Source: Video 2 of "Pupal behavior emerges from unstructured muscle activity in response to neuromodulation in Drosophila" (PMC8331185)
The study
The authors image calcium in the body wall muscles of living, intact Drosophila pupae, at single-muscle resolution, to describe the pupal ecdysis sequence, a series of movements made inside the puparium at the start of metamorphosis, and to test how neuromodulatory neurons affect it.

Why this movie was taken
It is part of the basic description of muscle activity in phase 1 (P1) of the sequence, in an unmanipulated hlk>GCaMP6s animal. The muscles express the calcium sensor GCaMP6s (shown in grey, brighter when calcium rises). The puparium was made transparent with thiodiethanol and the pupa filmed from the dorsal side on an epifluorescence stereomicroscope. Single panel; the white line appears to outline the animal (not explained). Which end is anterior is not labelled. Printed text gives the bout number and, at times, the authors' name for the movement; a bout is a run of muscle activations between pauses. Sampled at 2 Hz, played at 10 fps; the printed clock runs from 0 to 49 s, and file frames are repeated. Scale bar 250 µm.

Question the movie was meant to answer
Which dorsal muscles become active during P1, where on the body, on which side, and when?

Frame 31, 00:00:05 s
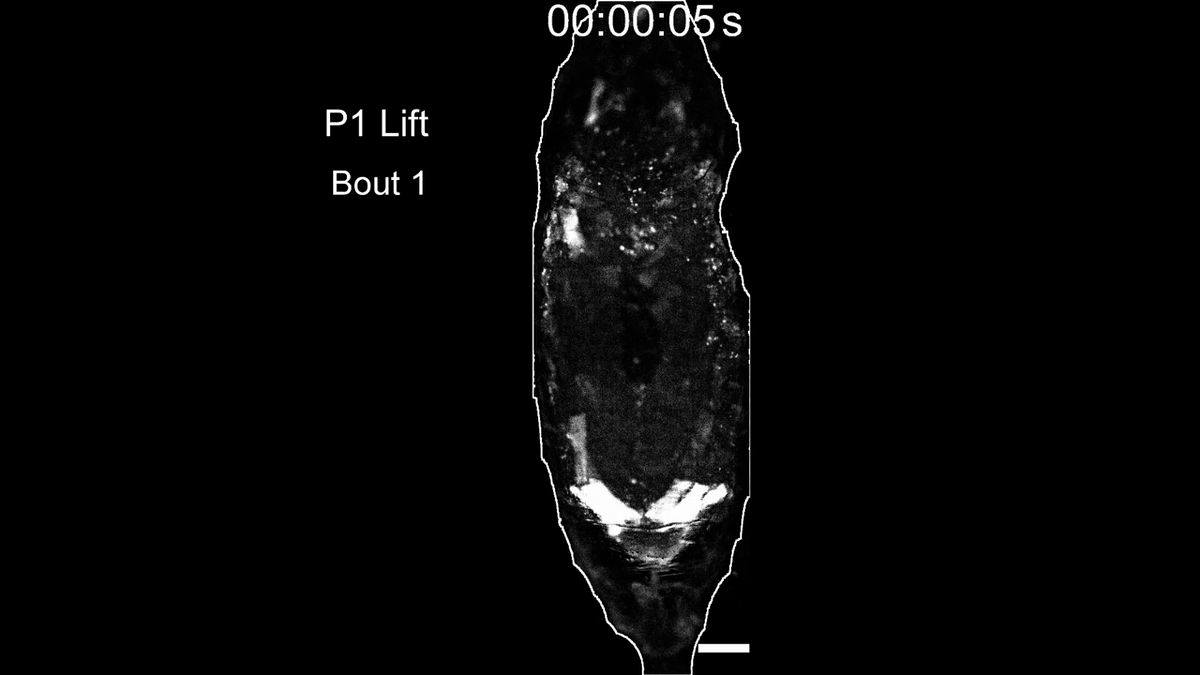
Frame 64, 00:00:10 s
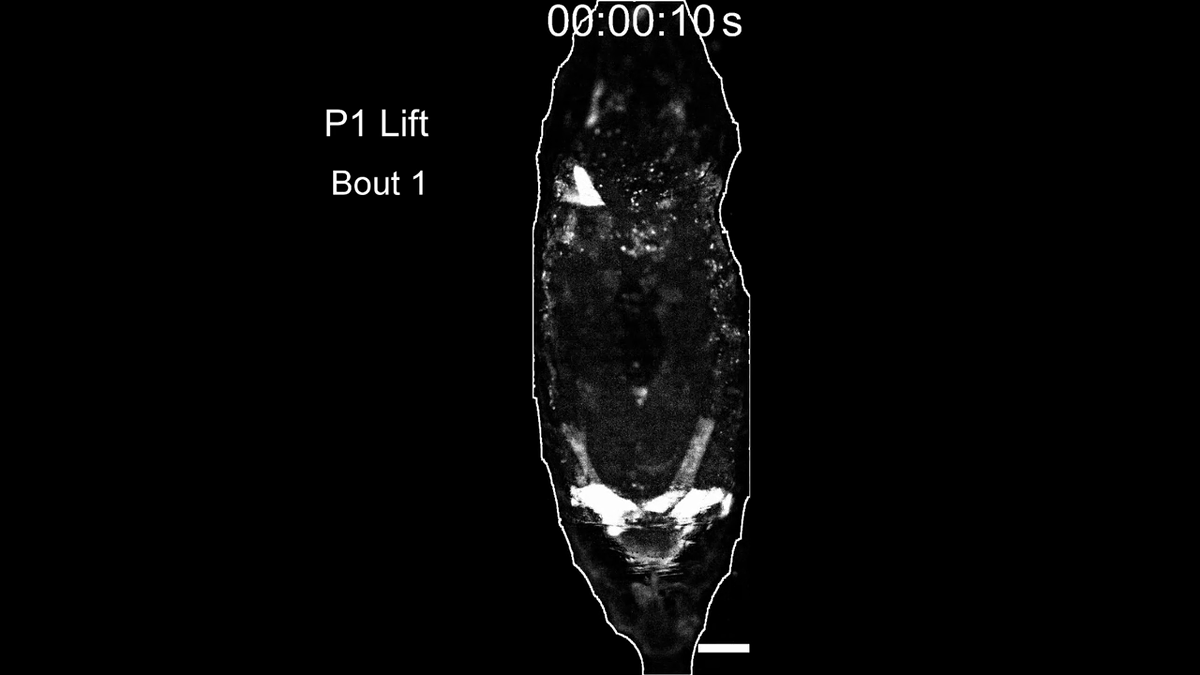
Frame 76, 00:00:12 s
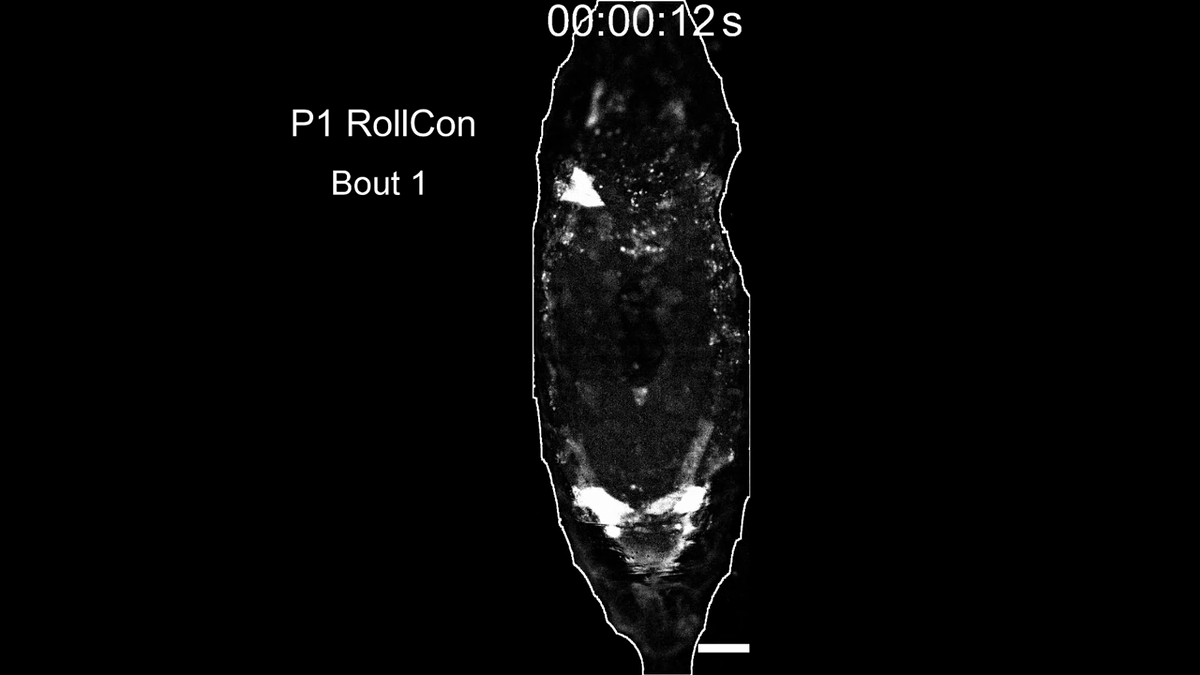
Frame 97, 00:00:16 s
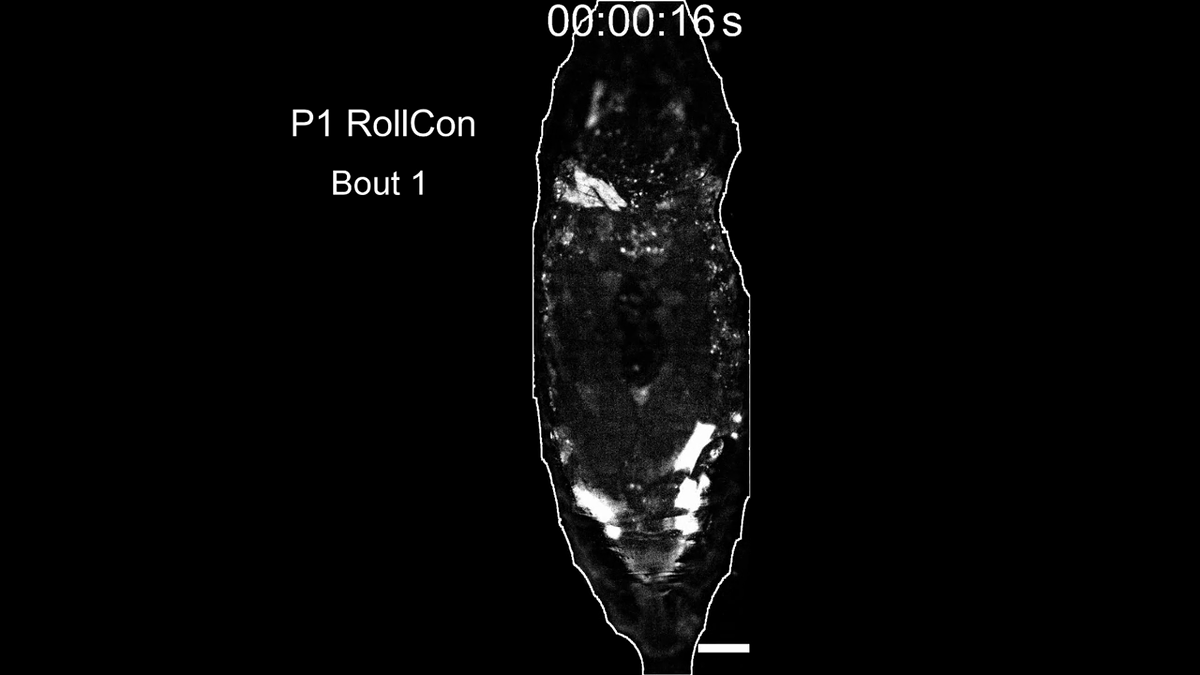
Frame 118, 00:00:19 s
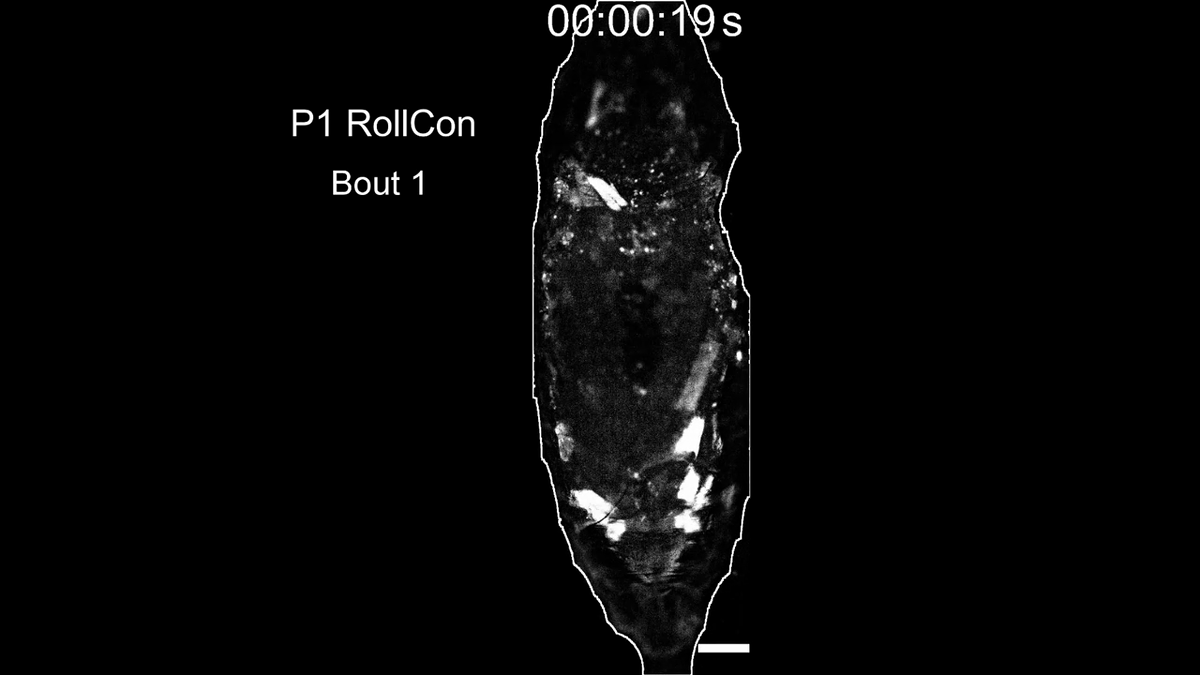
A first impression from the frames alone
The strap that trails in the lift belongs to the flank that rolls next. Seen: in lift 1 the left strap leads and the right trails, then the roll goes right. In lift 2 the right strap leads and the left trails, then the roll goes left. The leading strap in lift 2 is also the one left dimly active by the previous roll. Inference: residual excitability on the last rolling side could give it a head start in the lift and an earlier burn-out, leaving the other side to win the roll. That would be a simple mechanism for alternation. If it holds, the roll side could be predicted about 5-9 s ahead. Only two bouts are available, so chance agreement is quite possible.

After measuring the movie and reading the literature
Slower lift strap sits on next rolling side
In 2 of 2 cycles of one fly pupa, the strip of back muscle that is slower to brighten during the lift is on the side that rolls next, but two cycles cannot separate this from chance, and the proposed leftover-activity cause is not supported.

The test this claim needs, scoring many dorsal P1 bouts blind, could not be run: the only dorsal movie listed holds two lifts of one pupa, and the four others opened are lateral. The causal test, biasing one side's motor neurons, is also undone.

During phase 1 a fly pupa squeezes its rear on both sides (the lift) and then sends a contraction forward along one side of its back (the roll); the rolling side alternates. The first reader saw that the strap ahead of the terminal muscles is unequal in the lift, that the trailing side rolls next, and proposed leftover activity as the cause.

What is seen: by time to half-rise, the trailing strap is on the next rolling side in 2 of 2 lifts. In lift 1 half-rise is 5.0 s on the left and 7.9 s on the right, and the right rolls. In lift 2 it is 33.3 s on the right and 34.4 s on the left, and the left rolls. Shifting the measuring regions keeps this order.

Several measurements go against a clean rule. First rise is nearly simultaneous in lift 1, and one end of the right strap starts no later than the left. Peaks coincide in lift 2. The leading strap in lift 1 contains an extra near-vertical fibre, not seen on the right and weak in lift 2, so unlike muscles are partly compared. The brightness difference holds in lower pixels but nearly vanishes at the upper end, though that region has an unreliable baseline. In bout 2 the old leader is still brighter when the roll label appears.

The mechanism is not supported. Before lift 2 the right strap does glow from its roll, but the glow fades with a time constant near 4 s and would add about 7 grey levels by the lift peak, against a side difference near 100. Lift 1 has no clear residual, and earlier burn-out appears in 1 of 2 lifts. Excitability itself is untested.

Because sides alternate, 'the trailing side rolls next' says the same as 'the last rolling side leads', and that version is directly visible in only 1 of 2 lifts. Two lifts would agree on one rule or its opposite half the time by chance (inference).

The source paper shows this recording in Figure 2A and reports alternation and variable P1 recruitment; I found no link between lift asymmetry and next roll in the parts opened. Earlier work reports the alternation only. I rate it a modest, untested lead.

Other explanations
1. A real correlate of the alternating rhythm: the side that rolled last recruits its posterior dorsal muscles sooner in the next lift, then the other side rolls. About 22%. For: half-rise order, 2 of 2 lifts. The last-roll version is seen directly in only 1 of 2: the roll before lift 1 is off camera; a left roll is inferred from left anterior muscles already lit at t=0, as right anterior muscles light at about 37-46 s after the right roll. Against: n=2, mixed muscles, first rise unclear in lift 1. Untested: bouts where alternation fails.
2. The reader's mechanism (residual excitability gives a head start, earlier burn-out lets the other side win). About 5%. For: residual on the right before lift 2; earlier fall of the left strap in lift 1. Against: an exponential fitted over 25.5-30.5 s (tau 3.9 s, floor set at 20) predicts 27 at 36 s against 204 observed, so simple addition of leftover signal does not explain the roughly 100-unit side difference; no clear residual before lift 1; no earlier peak on the leader in lift 2. The fit tests carry-over of signal, not excitability, which muscle imaging here cannot test.
3. Optical artefact (tilt, focus, body roll, saturation, scaling). About 3%. For: saturated terminal muscles next to the ROIs; contrast-scaled display. Against: the favoured side swaps between lifts in the same framing, and the lift straps are mostly below saturation.

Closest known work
Nearest: PMC8331185 (source; passages and figures opened): same recording, alternating rolls, bilateral Lift; does not, in what I read, relate Lift asymmetry to the next roll. PMC5720592 (passages opened): alternating rolling contractions in Phase I; Phase 1 left/right calcium in muscle and CNS poorly correlated, antiphase in Phase 2; no prediction of side. PMC12088524 (passages opened): isolated larval CNS, side bias in anterior segments, and a model where biased input shifts head-sweep side; different stage and movement. PMC4430237 (abstract only): general left-right coordination in mammals. Left as new: only the order of strap recruitment within the lift against the side of the next roll, in 2 lifts.

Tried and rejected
Near-side strap before and after near-side rolls in lateral Videos 3 and 6: far side invisible, the next lift in Video 3 is cut off, the labelled animal in Video 6 is NCCAP-suppressed; judged by eye only and not counted either way. Terminal-muscle left-right difference as predictor: sign changes within lift 1, no clear rule. Addition of leftover signal: too small. General size difference between straps: withdrawn, since upper and lower ROIs disagree. First crops cut off the left flank and were discarded.

